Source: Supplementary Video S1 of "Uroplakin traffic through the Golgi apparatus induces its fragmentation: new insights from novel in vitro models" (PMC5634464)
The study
Uroplakins are membrane proteins of the bladder lining. The authors express tagged uroplakins in pig urothelial cells and in MDCK and HeLa cells, which do not make them naturally, and study their route through the cell, the Golgi apparatus and the role of the cytoskeleton.

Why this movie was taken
It films live MDCK cells co-expressing UPIb and UPIIIa tagged with EGFP, with no cytoskeletal drug; companion movies use nocodazole or cytochalasin D. Release of the protein was synchronised: overnight brefeldin A, washout, 2 h at 20 °C to let it accumulate in the Golgi, then 37 °C for imaging. Green is UPIb/UPIIIa-EGFP, the only marker described; the red, yellow and blue tints and horizontal stripes are not explained and may be file artefacts. Single panel, confocal, one frame every 3.8 s for 10 min, played at 15 frames/s. The file has 157 frames, but only about 79 look distinct. No clock, labels or scale bar.

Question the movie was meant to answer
Do UPIb/UPIIIa-EGFP positive vesicles move in these cells, and if so where, how fast and in what manner?

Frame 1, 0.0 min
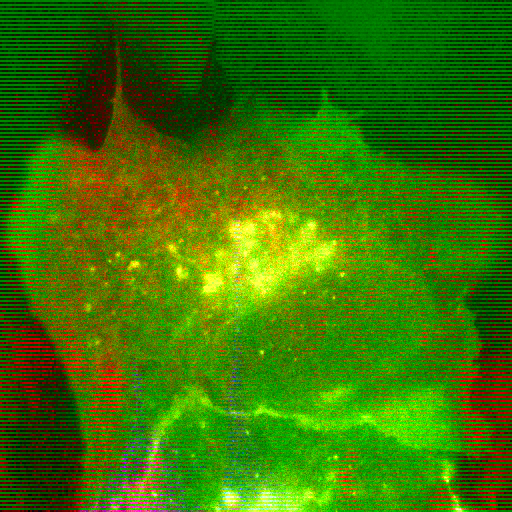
These MDCK epithelial cells are carrying a cargo they do not normally make: UPIb and UPIIIa, membrane proteins of the bladder lining. From other work, UPIIIa needs UPIb as a partner to leave the ER; the pair then passes through the Golgi and travels to the surface in membrane carriers. Such carriers usually leave the trans-Golgi as vesicles or tubules, and kinesin and dynein haul them along microtubules, with actin acting more locally near the cortex. Brefeldin A held the cargo back in the ER, the 20 °C step let it gather in the Golgi, and 37 °C now permits exit. With the cytoskeleton intact, the movie tests whether carriers move, and how.

The starting state fits a loaded Golgi: UPIb/UPIIIa-EGFP is concentrated in a lumpy cluster in the central cell, probably beside the nucleus, which would be the smoother, dimmer area below it. The neighbouring cell has a similar cluster. Separate puncta already lie outside the main cluster, probably post-Golgi carriers, though endosomes or Golgi fragments are possible. Signal along the cell–cell border suggests some cargo has already reached the plasma membrane, although overlapping cell edges would also brighten it. One frame cannot show which puncta move; the unexplained tints and stripes are not evidence of a second protein.

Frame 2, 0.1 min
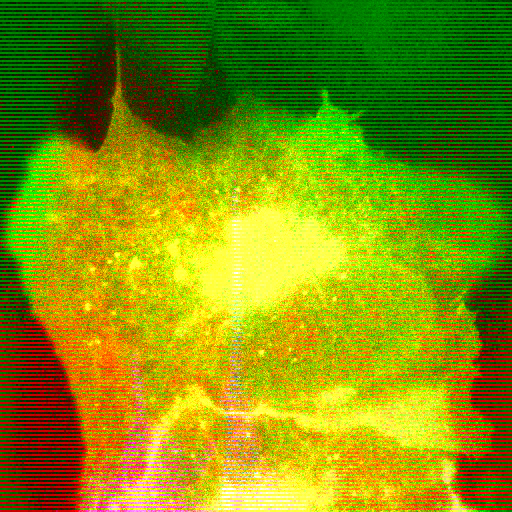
Most of the UPIb/UPIIIa-EGFP puncta stay put over these few seconds. Those on the left of the Golgi, the pair over the probable nucleus and those in the neighbouring cell keep nearly the same positions relative to one another and to the cell border. From other work, a carrier hauled by kinesin or dynein often runs at about 1 µm/s, so a sustained run would probably show as a clear displacement. These puncta are therefore probably paused or tethered carriers, or else endosomes or Golgi fragments. So short an interval cannot separate these options, since microtubule-driven carriers typically alternate runs with pauses.

The Golgi, cytoplasm and cell border all brighten together, much too fast and uniformly for synthesis or delivery of cargo, so this is an intensity shift in the recording. It saturates the Golgi, hiding any budding there, and newly noticeable faint puncta need not be newly formed. The cell edges and their thin protrusions are unchanged.

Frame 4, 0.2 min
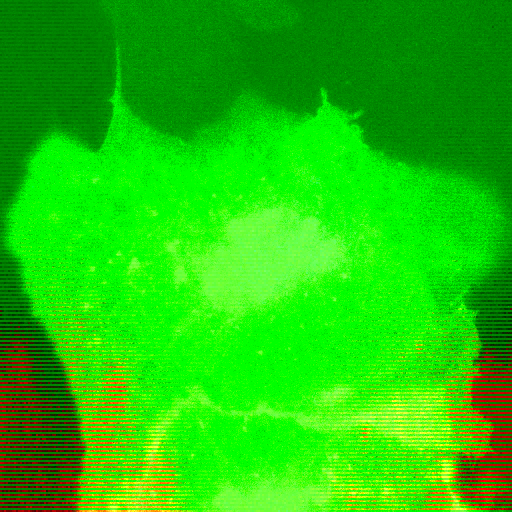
Most of the larger UPIb/UPIIIa-EGFP bodies beside the Golgi remain in place for a second interval, with the group to its left keeping almost the same spacing. A brief pause between motor-driven runs becomes a less likely explanation for all of them. The bigger, irregular ones next to the main cluster could be Golgi elements that have not rejoined it after brefeldin A washout; the smaller ones could be tethered carriers or endosomes.

One possible exception is the fainter of the two puncta over the probable nucleus, which seems to sit slightly closer to the Golgi while its partner stays put. If it is the same punctum, this could be a short microtubule-driven step, but one faint displacement cannot establish that or exclude a focus change.

The Golgi keeps its outline, with no tubule or bud visible. The cell-wide signal change is again a recording shift, so it says nothing about cargo delivery.

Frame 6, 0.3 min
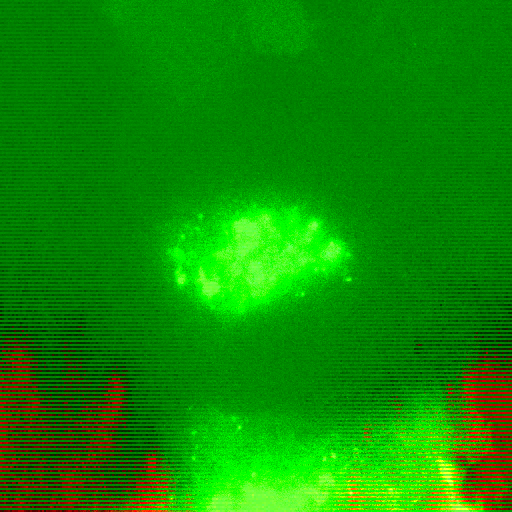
The cargo has not left this cell in a few seconds. UPIb/UPIIIa-EGFP cannot clear from the whole cytoplasm, cell border and thin protrusions that fast while the Golgi stays in place, and a retracting cell would drag its Golgi along. The optical section has most likely moved to another level, probably above the thin, spread part of the cell. The earlier cell-wide brightening, which I called a recording shift, may also have been partly focus.

This view resolves the Golgi as a cluster of compact, cargo-filled lumps, as expected of a ribbon loaded at 20 °C. The two irregular bodies on its left side remain close to their earlier positions, which favours Golgi elements over travelling carriers.

The more distant puncta have disappeared with the cytoplasm, so they probably lie at another depth. Small puncta now rim the Golgi and dot the neighbouring cell; they could be carriers, but their appearance here shows neither budding nor movement.

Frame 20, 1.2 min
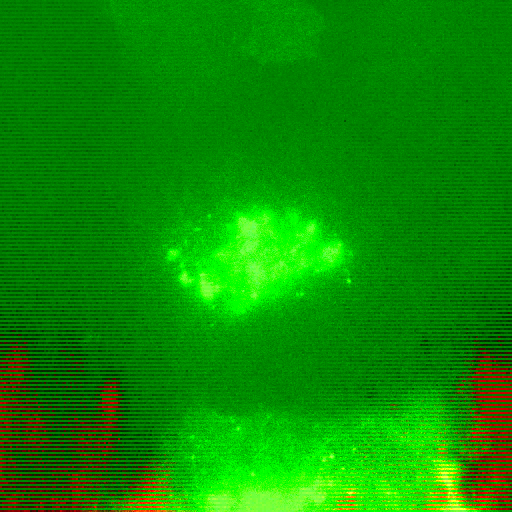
The Golgi keeps most of its UPIb/UPIIIa-EGFP for almost another minute, while the small elements around it behave differently from one another. The punctum off its right tip and the one beneath its lower edge hardly move, and the close pair in the neighbouring cell also stays put. Far longer than a typical motor pause, this suggests tethering, or that these are endosomes or Golgi fragments.

The left side is less static: the diffuse signal between the Golgi and its outlying bodies thins, leaving one body more rounded and separate, and the small puncta above them change arrangement. Local carrier movement or Golgi remodelling could do this, but so could a slight focus change, and no single punctum can be followed on a long run.

A faint strand links the right-hand punctum to the Golgi tip through most of this minute. Lasting that long in one place, it is probably a thin membrane tubule holding the punctum there, though small carriers queued along one track would look similar; no detachment is visible.

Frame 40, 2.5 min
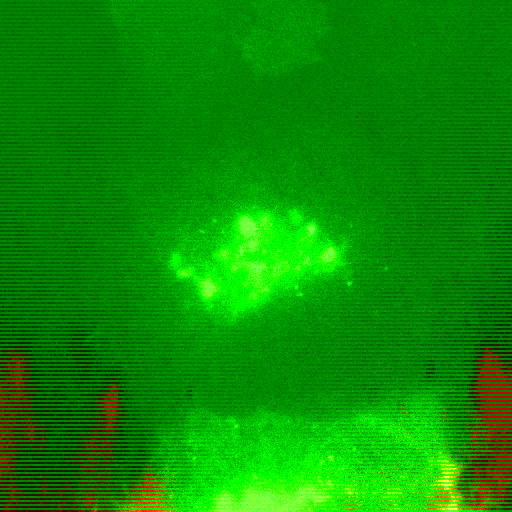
The Golgi is slowly remodelling on its left flank. The two cargo-filled bodies there draw toward each other, mostly within about 45 seconds, losing some 40% of their spacing, and now form a short chain beside the main cluster. They close on each other rather than on the ribbon: the gap between the nearer body and the main cluster does not shrink. The larger Golgi lumps barely shift, so whole-cell drift does not explain this. So gradual an approach looks unlike a fast carrier run; membrane tension along a thin bridge between the bodies, or slow motor pull, would fit. Fusion is not resolved, and a slow focus change may sharpen the effect.

Small elements behave differently. A punctum now lies well beyond the Golgi's right tip, with at most a faint hint of it one view earlier, and others come and go above the left flank, one approaching the Golgi and stopping there. Fast post-Golgi carriers could do this, but so could entry from another depth. The punctum nearer the right tip still holds its place, while the strand joining it to the Golgi has faded over the past half minute, so any tether is now too thin to detect or has let go.

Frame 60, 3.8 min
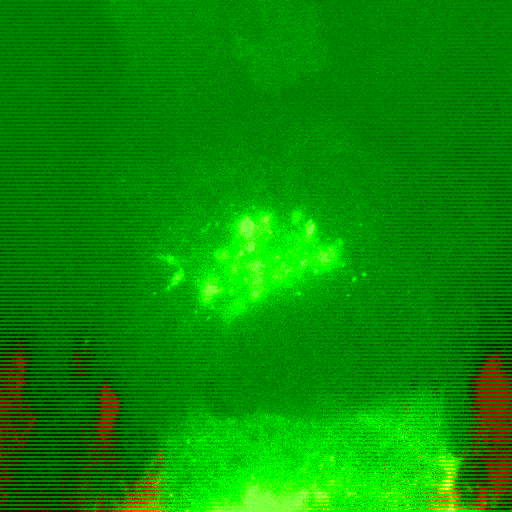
Carriers now move visibly off the Golgi's right tip. The punctum lying beyond the tip runs farther outward over two successive views, covering about a fifth of the nucleus's length in 15 seconds, then stalls and fades: a run followed by a pause, as kinesin on microtubules would give. Moments later fresh puncta appear in line along the path of the vanished strand, and one then sits free beside the lingering punctum for the rest of the interval. Release from the Golgi tip probably supplied it, although the break itself falls between views. Another punctum far out appears to come back toward the tip in uneven steps, so traffic is not only outward.

The outlying Golgi elements on the left flank are being stretched. The two bodies keep their short chain for most of this minute, while faint material extends beyond the outer one. Then, within about 12 seconds, both elongate into a bent, hook-like strand, its ends pointing away from the Golgi and a clearer gap behind it. The main lumps barely shift, so drift does not explain this. Kinesin pulling membrane outward against dynein or a tether would do so; rotation or a focus change could contribute.

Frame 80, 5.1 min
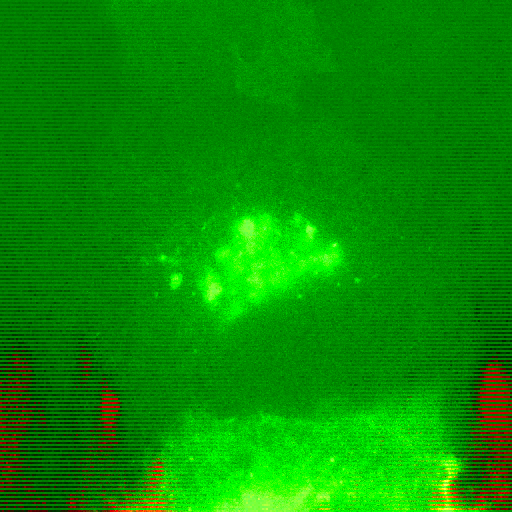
The stretched Golgi element on the left flank is drawn out farther and comes apart. Its upper arm lengthens along a straight line away from the Golgi, thins and becomes beaded, ending as a thin row of puncta. Meanwhile its connection to the lower arm weakens step by step over about 40 seconds, and the lower arm shortens into a compact body. Outward motor pull on a membrane tubule would explain this, with the shorter piece relaxing once tension is lost; in other carriers, motor-driven tension is thought to aid membrane scission (PMC4021352). A link too thin to detect, or one leaving focus, remains possible. The two bodies may also never have fused, and simply separated again.

A small punctum above the right tip appears to move outward over about 20 seconds, away from the Golgi, probably as a carrier run. Off the tip itself, the two lingering puncta close up until only one is resolved. Single puncta now lie well above and below the Golgi, each nearly still for about 35 seconds, probably carriers paused after a quick move, though they could have entered from another depth. The main Golgi remains loaded, so export is gradual at most.

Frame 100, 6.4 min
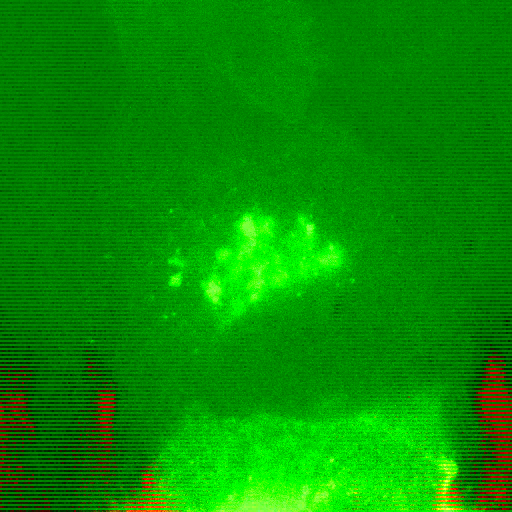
The stretched Golgi element sheds a carrier. As the row of puncta reaching away from the Golgi shortens, its outermost piece stays behind, a clear gap opens, and the piece travels on along the line of the former strand. It covers about a tenth of the nucleus's length within one 8-second view, pauses for about 30 seconds, then turns back over about 15 seconds. A tubule end severed under motor pull would do this, and the reversal suggests kinesin and dynein acting on the same membrane. This is direct support for cargo leaving an outlying Golgi element, although that element's own link to the main Golgi is unknown.

The remainder recoils within about 25 seconds into a compact piece beside the rounder body, then becomes a small irregular cluster just above it. The body itself hardly moves, so drift does not explain this.

Below the pair, another small punctum appears next to the lower body and steps away from the Golgi over about 45 seconds. By contrast, the puncta near the right tip and well below the Golgi barely move for over a minute, favouring tethering or endosomes over brief pauses. The main Golgi stays loaded.

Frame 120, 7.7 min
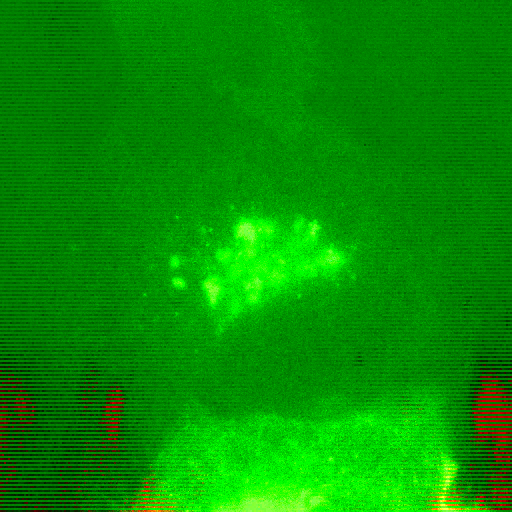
The carrier shed from the outlying Golgi element resumes its outward journey. Within about 15 seconds it covers nearly a fifth of the nucleus's length along the same line, then stalls, now about half a nuclear length from the main Golgi, and stays there for a minute. A run, a reversal and a second run along one line fit transport on a single microtubule track or bundle, with switching between opposing motors.

The remaining outlying material settles into two separate bodies rather than rejoining the ribbon. Over about 35 seconds the irregular upper cluster rounds up; both bodies then change shape and tilt, but their spacing and their gap from the Golgi hardly change, as membrane relaxing after motor pull would.

The close pair of puncta below them separates. One member steps away from the Golgi in two hops with a pause of about 25 seconds between them, holds for another 25 seconds, then is lost from view. Off the right tip, the long-still punctum is briefly replaced by puncta farther out, and within about 15 seconds one again holds its place, so even this tethered site is disturbed. The puncta at and well below the Golgi's lower edge stay put. The main Golgi remains loaded.

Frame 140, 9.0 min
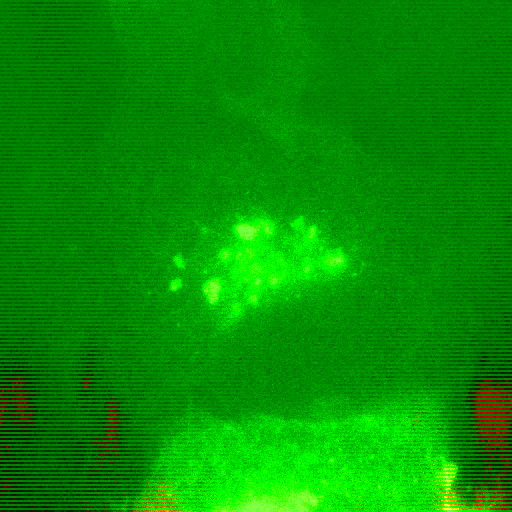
The two outlying Golgi bodies on the left flank remain separate and are now jostled rather than transported. They rock against each other, so the line between them tilts the other way by the end, while their spacing and their gap from the main Golgi barely change. Brief, opposing tugs from kinesin and dynein on tethered membrane would produce this. The carrier shed earlier stays parked far to the left of them for the whole interval, so it too is probably tethered, or waiting without an engaged motor.

Smaller elements remain more changeable. Below the pair, one punctum becomes two or three within about 35 seconds, and they then fade from view within about 25 seconds. Carriers arriving, hopping and leaving the optical plane fit best, but no path is traceable here. The punctum that had hopped away and stalled does not reappear; a fainter one, nearer the lower body, lingers instead.

Several puncta around the Golgi dim together as its lumps look more distinct, so a slight focus change is more likely than export. The Golgi remains loaded.

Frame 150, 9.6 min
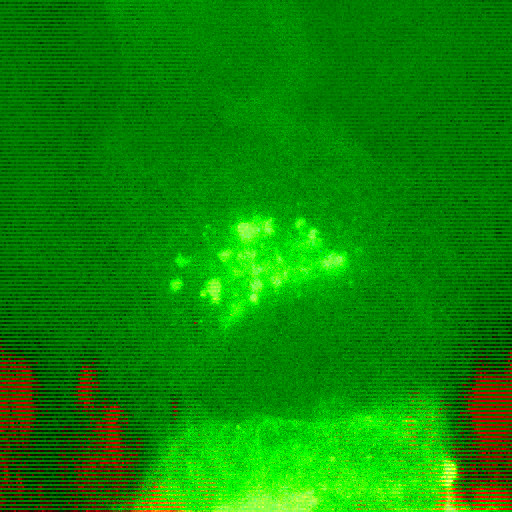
The detached Golgi bodies on the left flank are still tethered and only changing shape: the lower one holds its place, while the upper one becomes less rounded and ends with a short extension toward the Golgi, as a weak inward tug would produce. The nearest lump of the main Golgi gains a small bulge on its outer side about halfway through and keeps it. This could be an early bud or a carrier lying against it, but no release is seen.

The long-lingering punctum off the right tip shifts slightly within about 8 seconds, then stalls, and another appears above the tip and stays. Faint puncta below the left pair come and go, again fitting short hops with pauses, or changes of depth. The carrier parked far out on the left fades toward the noise without having moved, which could be a focus change or bleaching as easily as arrival at a membrane.

The Golgi ends still loaded, so export was at most partial. The movie supports mixed behaviour, with many tethered elements and a few mobile ones, of which only isolated carriers can be followed.

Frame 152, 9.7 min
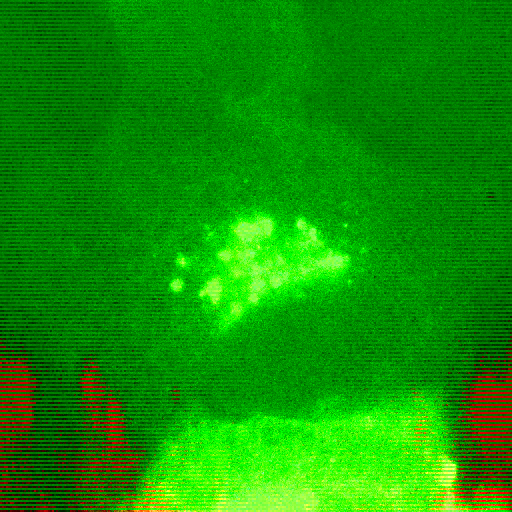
The Golgi and its tethered outlying bodies hold their positions over these last few seconds, so the cell shows no burst of cargo export. UPIb/UPIIIa-EGFP brightens in the Golgi, cytoplasm and neighbouring cell at once, too fast and too broadly for cargo delivery; a focus or recording shift explains it, and also makes the Golgi lumps look swollen and merged.

The small bulge on the left-hand Golgi lump is still attached, so it has not been released as a carrier. The upper outlying body no longer clearly reaches toward the Golgi, which weakens my suggestion of an inward tug; that extension was probably within frame-to-frame variation.

The punctum off the right tip appears slightly farther out, while the one below it stays put. Single puncta are now distinct above the Golgi and above its right tip. They could be mobile carriers, but the brightening could equally have revealed them, and no path from the Golgi is visible.

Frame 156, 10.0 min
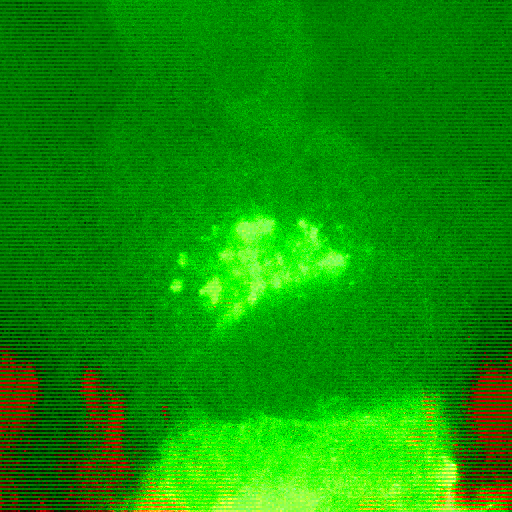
The Golgi finishes the ten minutes still loaded with UPIb/UPIIIa-EGFP, and its outlying bodies remain tethered. The left pair keeps its spacing and its gap from the Golgi, with the upper body merely becoming narrower, and the bulge on the nearest Golgi lump is still attached. It is therefore more likely a stable part of the Golgi, or an element resting against it, than a carrier about to leave.

The small puncta are again the changeable part. Where one faint spot lay above the left flank, two now sit side by side, while the isolated punctum above the Golgi is lost and the one off the right tip blurs. Carriers hopping briefly would do this, but the blurring also fits a slight change of depth. The punctum below the right tip barely moves, extending its long stay.

Overall, the movie supports stop-and-go movement: many elements stay tethered beside the Golgi, while a few carriers run outward or back in steps separated by pauses. No carrier was followed to the plasma membrane, so delivery there remains untested.

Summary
The cell carries UPIb/UPIIIa-EGFP, held back by brefeldin A, gathered in the Golgi at 20 °C and released at 37 °C. From other work, the UPIb/UPIIIa pair can leave the ER (PMC4051706), and post-Golgi carriers travel along microtubules with kinesin (PMC6605799). The movie opens with a loaded Golgi, scattered puncta and signal along the cell border. By 0.3 min the thin cytoplasm, border and distant puncta are lost from view, most likely through refocusing, so later frames mainly report the Golgi region.

The Golgi stays loaded to 10.0 min, but a few carriers move off it. A punctum runs outward from the right tip at 2.5–2.8 min, and another probably comes free of the tip by 3.0. On the left, two outlying bodies drew together by 2.5 min and stretched into a hook by 3.8. The upper arm then lengthened, and its outer end broke off at about 5.3 min and travelled away, while the rest recoiled and settled as two bodies from 7.7 onward. Motor pull on membrane tubules probably explains this. Many other puncta lingered for minutes. Global brightness changes were recording or focus shifts, not cargo delivery.

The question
Yes, some UPIb/UPIIIa-EGFP carriers move, around the Golgi and out to about half a nuclear length from it. Their manner is stop-and-go and sometimes reversing. The best case is the piece shed on the left: it ran outward at 5.4–5.6 min, paused, backed up at 6.1–6.3, ran out again by 6.7 and then parked for over two minutes. The outward run off the right tip at 2.5–2.8 min is the next best, and a punctum below the left bodies made two hops between 6.4 and 7.1. Many others barely moved; the punctum at the right tip held its place from 0.3 to 6.5 min.

Speed can only be bounded. Runs covered about a tenth of the nucleus's length between views; if the nucleus is 15–20 µm long, that is roughly 0.2–0.3 µm/s. Each image is stored twice, so views are really about 7.6 s apart, and brief faster runs would be underestimated or missed. In the crowded area beside the Golgi, links between puncta are no better than chance. In the nocodazole companion, about four in five spots were still in place a minute later, against about a third here; this fits microtubule-driven movement, though the cells, focus and spot detection differ. Traffic at the periphery and arrival at the plasma membrane are unanswered, because those regions left view by 0.3 min.

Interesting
First, an outlying Golgi element stretches, forms a beaded strand and sheds its end, which moves back and forth along one line (3.8–6.7 min). I am fairly sure of the shedding and the reversal, less of the element's identity and of the motors. A Golgi marker, a microtubule label, and dynein or kinesin inhibition would test this.

Second, some puncta beside the Golgi linger for minutes, one joined to the tip by a strand for more than its first minute, while others change. Two populations may exist: mobile carriers and tethered carriers or endosomes. I am moderately sure. Faster volume imaging with Rab11 or endosome markers, and longer nocodazole recordings, could separate them.

Third, the bright Golgi area shrinks steadily to about half or less by 9.3 min, in the neighbouring cell as well, while the nuclear outline and fine perinuclear texture come into view. Slow focus change or bleaching, shared by both cells, is likely, but export from both could contribute. Measuring Golgi fluorescence in whole-cell volumes, against cells kept at 20 °C, would decide. Meanwhile a dim neighbouring cell appears to push a jagged edge toward this one by about a third of a nuclear length, so the surrounding layer is itself moving.

